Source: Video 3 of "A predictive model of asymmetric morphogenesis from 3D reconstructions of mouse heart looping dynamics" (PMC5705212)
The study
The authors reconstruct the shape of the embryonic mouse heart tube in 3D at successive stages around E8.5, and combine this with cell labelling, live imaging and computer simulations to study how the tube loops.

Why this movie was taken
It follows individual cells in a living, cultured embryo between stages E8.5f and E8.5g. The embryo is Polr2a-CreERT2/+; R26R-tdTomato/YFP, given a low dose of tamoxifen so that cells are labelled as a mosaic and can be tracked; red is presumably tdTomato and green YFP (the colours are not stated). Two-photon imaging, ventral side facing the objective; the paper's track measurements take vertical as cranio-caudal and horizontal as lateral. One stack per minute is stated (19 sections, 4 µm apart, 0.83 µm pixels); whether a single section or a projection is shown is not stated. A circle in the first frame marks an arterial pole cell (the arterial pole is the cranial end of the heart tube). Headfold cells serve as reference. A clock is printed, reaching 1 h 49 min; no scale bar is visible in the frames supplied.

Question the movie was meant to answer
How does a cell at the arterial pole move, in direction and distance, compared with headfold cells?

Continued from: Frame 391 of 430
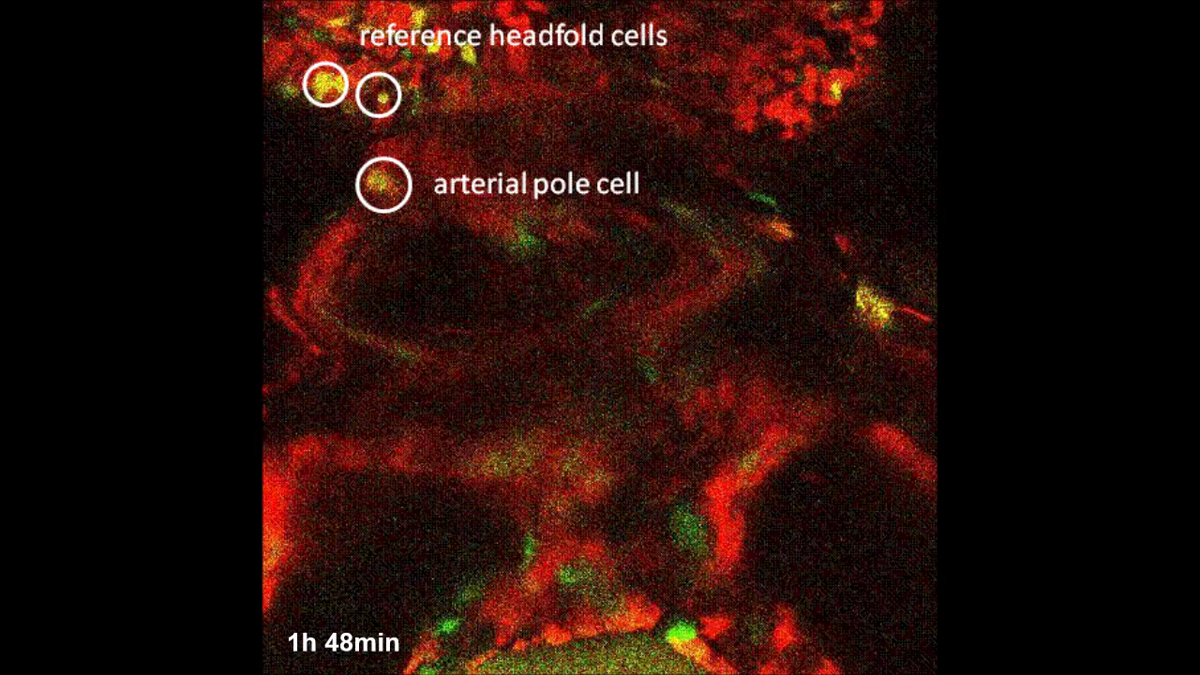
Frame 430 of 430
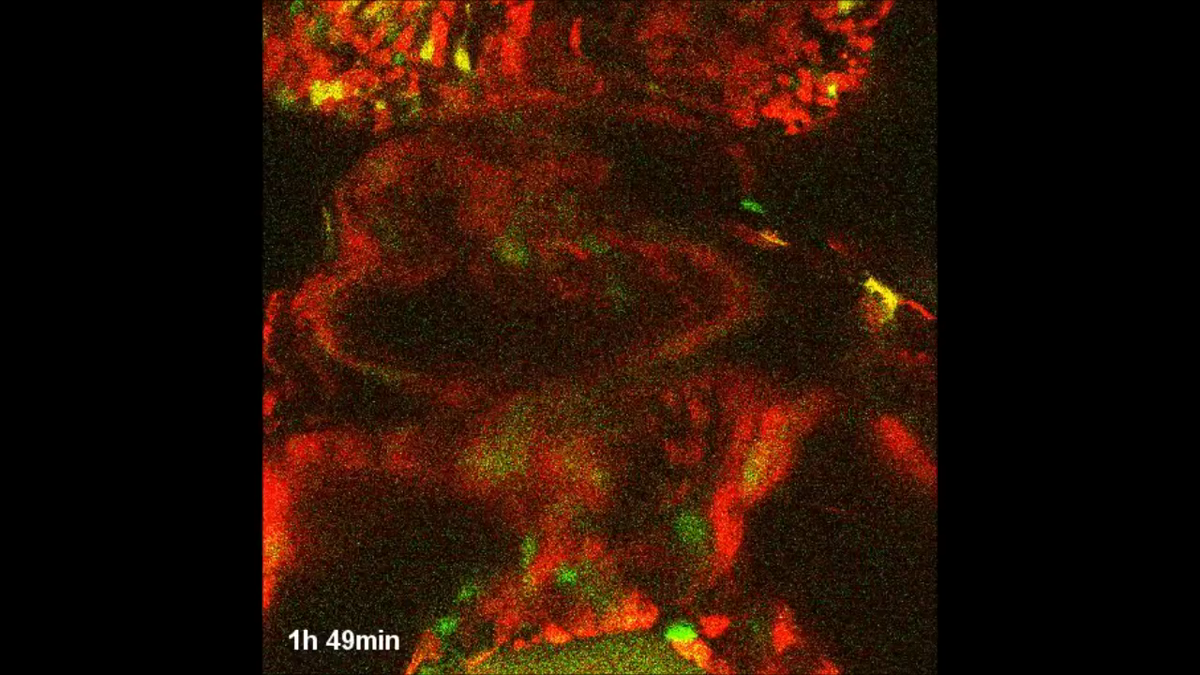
The heart takes one more beat-related step, and the arterial pole's displacement does not measurably progress. This is the 1 h 49 image already shown once before the 1 h 48 hold, so only one minute of biology separates the two shapes. In that minute the cranial tube wall rounds outward and a notch forms between it and the mid-tube bulge, whose wall thins. The venous pole wall on the opposite side thickens. The heart showed much the same combination at 1 h 47, so this is probably the myocardium caught at a recurring phase of contraction, not growth.

The pole cell is no longer distinct; only a faint patch remains near its last position, so its endpoint is best read at 1 h 48. The nearby headfold cells stay sharp and descend only slightly, and the foregut barely moves. The pole cell also disappeared at 1 h 47 and returned at 1 h 48, so the fading is probably the beat carrying it in depth, not cell loss.

The net lateral displacement relative to the head therefore stands, but this last image neither strengthens nor weakens rotation as its cause.

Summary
The beating heart tube was suspended between the arterial pole, under the head, and the venous pole. As such a tube lengthens between fixed ends, it must bend, and asymmetric movement at the poles is thought to bias that bend. From 0 min to 1 h 49 min the wall repeatedly narrowed, refilled and changed shape between one-minute samples, as expected of contraction sampled at scattered phases.

Slower displacement accumulated beneath this. The double-labelled pole cell moved mainly laterally to about 30 min, about equally laterally and caudally to 1 h, mainly caudally to 1 h 18, and again about equally to 1 h 45. Comparisons at similar tube shapes showed that the beat did not cause the trend. Headfold and foregut also descended, so the embryo drifted or tilted. The pole cell dimmed and brightened with tube shape: it was nearly lost at 1 h 47, clear at 1 h 48 and lost again at 1 h 49, probably carried in depth by the beat. One headfold cell gave way to small bright bodies from about 1 h 26. These frames show no clear cell division or cell addition.

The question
The movie answers this partly. From the first frame to 1 h 45 (frames 1, 147, 211, 331), the pole cell travelled about five cell widths laterally, away from the midline, and about as far caudally. This is toward the embryo's right if the view is unmirrored. A nearby tdTomato headfold cell, distinct throughout, descended roughly two-thirds as far but moved only about a third as far sideways. Relative to it, the pole cell therefore moved about three cell widths laterally and one and a half to two caudally. Direction is clear. Distance is approximate, because the beat jogs the pole cell by up to half a cell width, one marked headfold cell may not be the same object at start and end, and depth is unseen. Arterial pole rotation, known from other work (PMC5705206, PMC12135939), fits, but asymmetric growth or residual tilt could contribute.

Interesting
1. The tube may be bulging rightward with its pole. At roughly similar bulged shapes (first frame and 1 h 40), the wall on the pole cell's side lies three to four cell widths further out, while the opposite wall moves the same way by about two, no more than the headfold does. Relative to the head, the tube therefore widens on the pole cell's side. This could be early rightward looping plus widening. Confidence is low to moderate, because depth and beat phase differ. Beat-gated volumetric imaging would test it.

2. Venous pole wall thickness and tube shape recur together throughout the movie, suggesting coordinated inflow and tube contraction. Confidence is high for recurrence but low for order, since one image a minute cannot sequence the beat and slow scanning can mix phases. Fast imaging of calcium and wall motion would test it.

3. Movement differs along the body. Headfold and a cell outside the opposite side of the tube shift toward the pole cell's side, while cells at the foregut edge barely do; that edge instead descends more than the headfold. Tilt, twisting of the embryonic axis or retreat of the foregut entrance could explain this. Confidence is moderate for the difference, low for its cause. Tracking head, foregut and heart cells in 3D would separate them.

4. The headfold cell that turned into small bodies may have died, since its neighbours stayed whole. Confidence is low, because a change of depth could cut a long cell differently. The full stack or a death marker would test it.

